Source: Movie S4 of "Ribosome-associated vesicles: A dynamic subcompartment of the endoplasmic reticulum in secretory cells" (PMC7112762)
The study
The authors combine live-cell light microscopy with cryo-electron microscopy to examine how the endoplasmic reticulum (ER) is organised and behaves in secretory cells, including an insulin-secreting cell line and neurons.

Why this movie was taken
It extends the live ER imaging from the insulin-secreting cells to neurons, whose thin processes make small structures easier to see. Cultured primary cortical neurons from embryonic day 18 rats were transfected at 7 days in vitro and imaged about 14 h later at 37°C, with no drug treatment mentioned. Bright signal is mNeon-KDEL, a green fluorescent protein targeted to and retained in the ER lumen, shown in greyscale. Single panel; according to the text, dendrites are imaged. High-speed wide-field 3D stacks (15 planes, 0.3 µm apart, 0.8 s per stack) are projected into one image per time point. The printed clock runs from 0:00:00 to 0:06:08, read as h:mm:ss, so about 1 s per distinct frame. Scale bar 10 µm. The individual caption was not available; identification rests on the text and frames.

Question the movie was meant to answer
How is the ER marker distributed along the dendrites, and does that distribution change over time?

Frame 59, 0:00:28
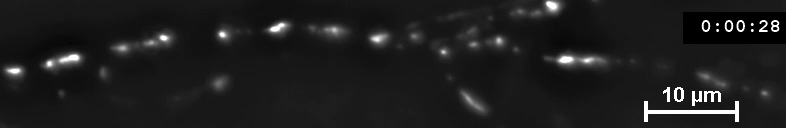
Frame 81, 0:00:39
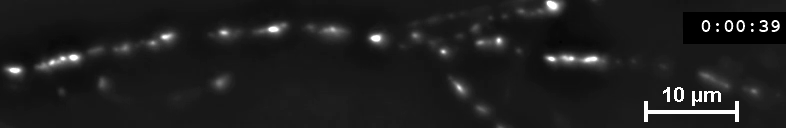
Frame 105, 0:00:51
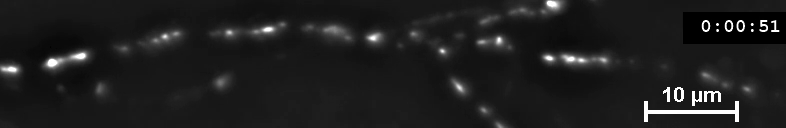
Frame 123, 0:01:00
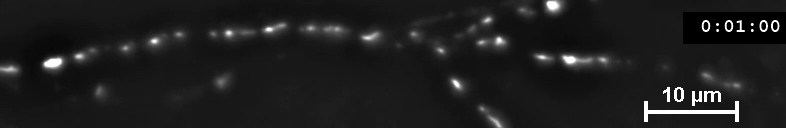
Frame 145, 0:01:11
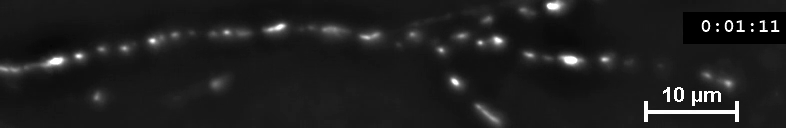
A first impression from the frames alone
A lumenal parcel passes through an occupied ER cluster without being absorbed and is delivered beyond it. Seen in frames and earlier notes: a small mNeon-KDEL punctum leaves one body, pauses at the edge of the next cluster, crosses it at roughly 0.45 µm/s while the beads there stay put, then joins the midway rod, whose near end brightens. Established: a soluble marker entering a continuous lumen should disperse into it. Inference: either detached ER-derived carriers travel beside resident ER, or two ER tubules run in parallel in one thin process and only one carries the swelling. Either would mean marker-rich ER domains can share a dendrite segment without mixing, which a single-file continuous tubule does not explain.

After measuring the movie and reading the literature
A moving ER blob passes resident ER intact
In one neuron's dendrite, a small packet of ER marker travels through a stretch already occupied by stationary ER and comes out at about its starting brightness, which is the same behaviour the authors plot for another packet in the same dendrite.

What cannot be tested comes first. This movie has one lumen channel and each frame is an extended-depth-of-focus projection, so neither the membrane around the parcel nor its depth is known. How it is enclosed and what moves it are inferences.

The event itself is real. A small spot leaves the compact body near the branch at about frame 90, stops for about 4 s at the edge of the next cluster, then crosses it and reaches the midway rod by frame 131. The track is unbroken and nearly straight at 0.45-0.49 µm/s. Time-shuffling or reversing the slope removes it, and the same scan finds the punctum the authors tracked.

Its content largely travels with it. Flux is about 3.5-3.9k before and 3.3-3.9k after the dense cluster, though the fit dips to 1.9k inside. The cluster returns to within 0.45k of its start, with its two main beads in place and one extra faint peak. The rod gains about 4-5k. In this dendrite, 5 of 5 measurable crossings by three parcels left 22% or less of the added brightness; three of three parcels that stopped kept theirs in the body they joined. Exclusion from resident ER is therefore not general. Three of the five crossings left a positive 14-22%, and a control from other times drifted more than the target residual, so modest transfer is not ruled out.

A detached carrier and a swelling moving along a thin parallel tubule both fit. I favour the carrier at about 60%, because the paper reports puncta with lumen and membrane markers and isolated vesicles in tomograms. The parcel may simply pass above, below or beside the resident ER.

As a discovery this is modest. Fig. S2 of the source paper follows another punctum through a resident body in this same dendrite, and movie S5 is a re-cut of the same recording. Fig. 1 shows a similar passage in an INS-1E cell, matched only by eye in movie S3. Fig. S14 adds a static vesicle in a dendritic region. No independent neuron recording was available. Elsewhere, ER-derived vesicles move independently of tubules, while ER fragments after glutamate stay put. What is left as new is the brightness accounting in one dendrite. A membrane marker with photoactivation of one moving parcel would decide between carrier and parallel tubule.

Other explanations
(a) Travelling swelling in a second, dim tubule parallel to the resident ER. For: fits all the counts and the sideways offset on the near side (0.6 µm at the edge, about 0.25 µm in the dense part). Against: nothing in this movie; the isolated vesicles in tomograms are from other cells. About 25%.

(b) Swelling or bolus in the same continuous lumen as the beads. For: small positive retained load, 14-22%, in three crossings, and a weak drift control. Against: main bead positions and most of the brightness unchanged. About 9%.

(c) Hand-over: parcel absorbed, different bead released. Against, for the target: unbroken track inside the cluster, without jump or pause. Not excluded for the crossings in which the parcel slows inside a body (B, D and the pause in the first body). About 4%, target only.

(d) Non-ER carrier holding the marker. Against: the paper reports that neuronal puncta colocalise with Halo-Sec61β, though this parcel was not tested. About 2%.

(e) Splice, drift or noise making the track: rejected by shuffles, stationary neighbours and the positive control. <1%.

(f) Stress-fragmented ER as a background state, compatible with the above; fragments after glutamate are largely stationary (PMC2668765). Not testable here.

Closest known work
Nearest: PMC7112762 (source, opened). Same dendrite and same behaviour plotted in fig. S2. Left as new: only the brightness accounting and the count of crossings against stops, in one dendrite.

PMC2668765 (opened, passages): dendritic ER with KDEL-tagged lumen markers breaks into vesicles after glutamate; these are largely stationary. Same type of marker; differs in motion and cause.

PMC11455953 (opened, passages): REEP1-4 vesicles in U2OS cells, ER-derived, moving independently of tubules; about 30 nm and poorly correlated with luminal KDEL marker.

PMC11643642 (abstract only): luminal transport by contracting tubules; bears on rival (b).

Ref. 65 of the source describes a dynamic vesicular ER subcompartment in hippocampal dendrites. I believe it is Bannai et al. 2004, from memory; searches did not return it and it was not opened, so it is only a lead.

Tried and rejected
Hand-over within the target cluster: tested with kymograph and line scan, rejected. Noise alignment: tested with shuffles and reversed slopes, rejected. The first line scan hit its slope bound and was rerun. The same-lag brightness control was too contaminated by drift and other movements to serve as a limit on transfer. The profile correlation of 0.98 has no properly matched control (others 0.61-0.87). Encounter C, a track leaving the rod near frame 101, added only 73 units to the body it crossed and could not be scored. S5 as an independent repeat: rejected, same recording. A full census was not done because tracks overlap at the left.

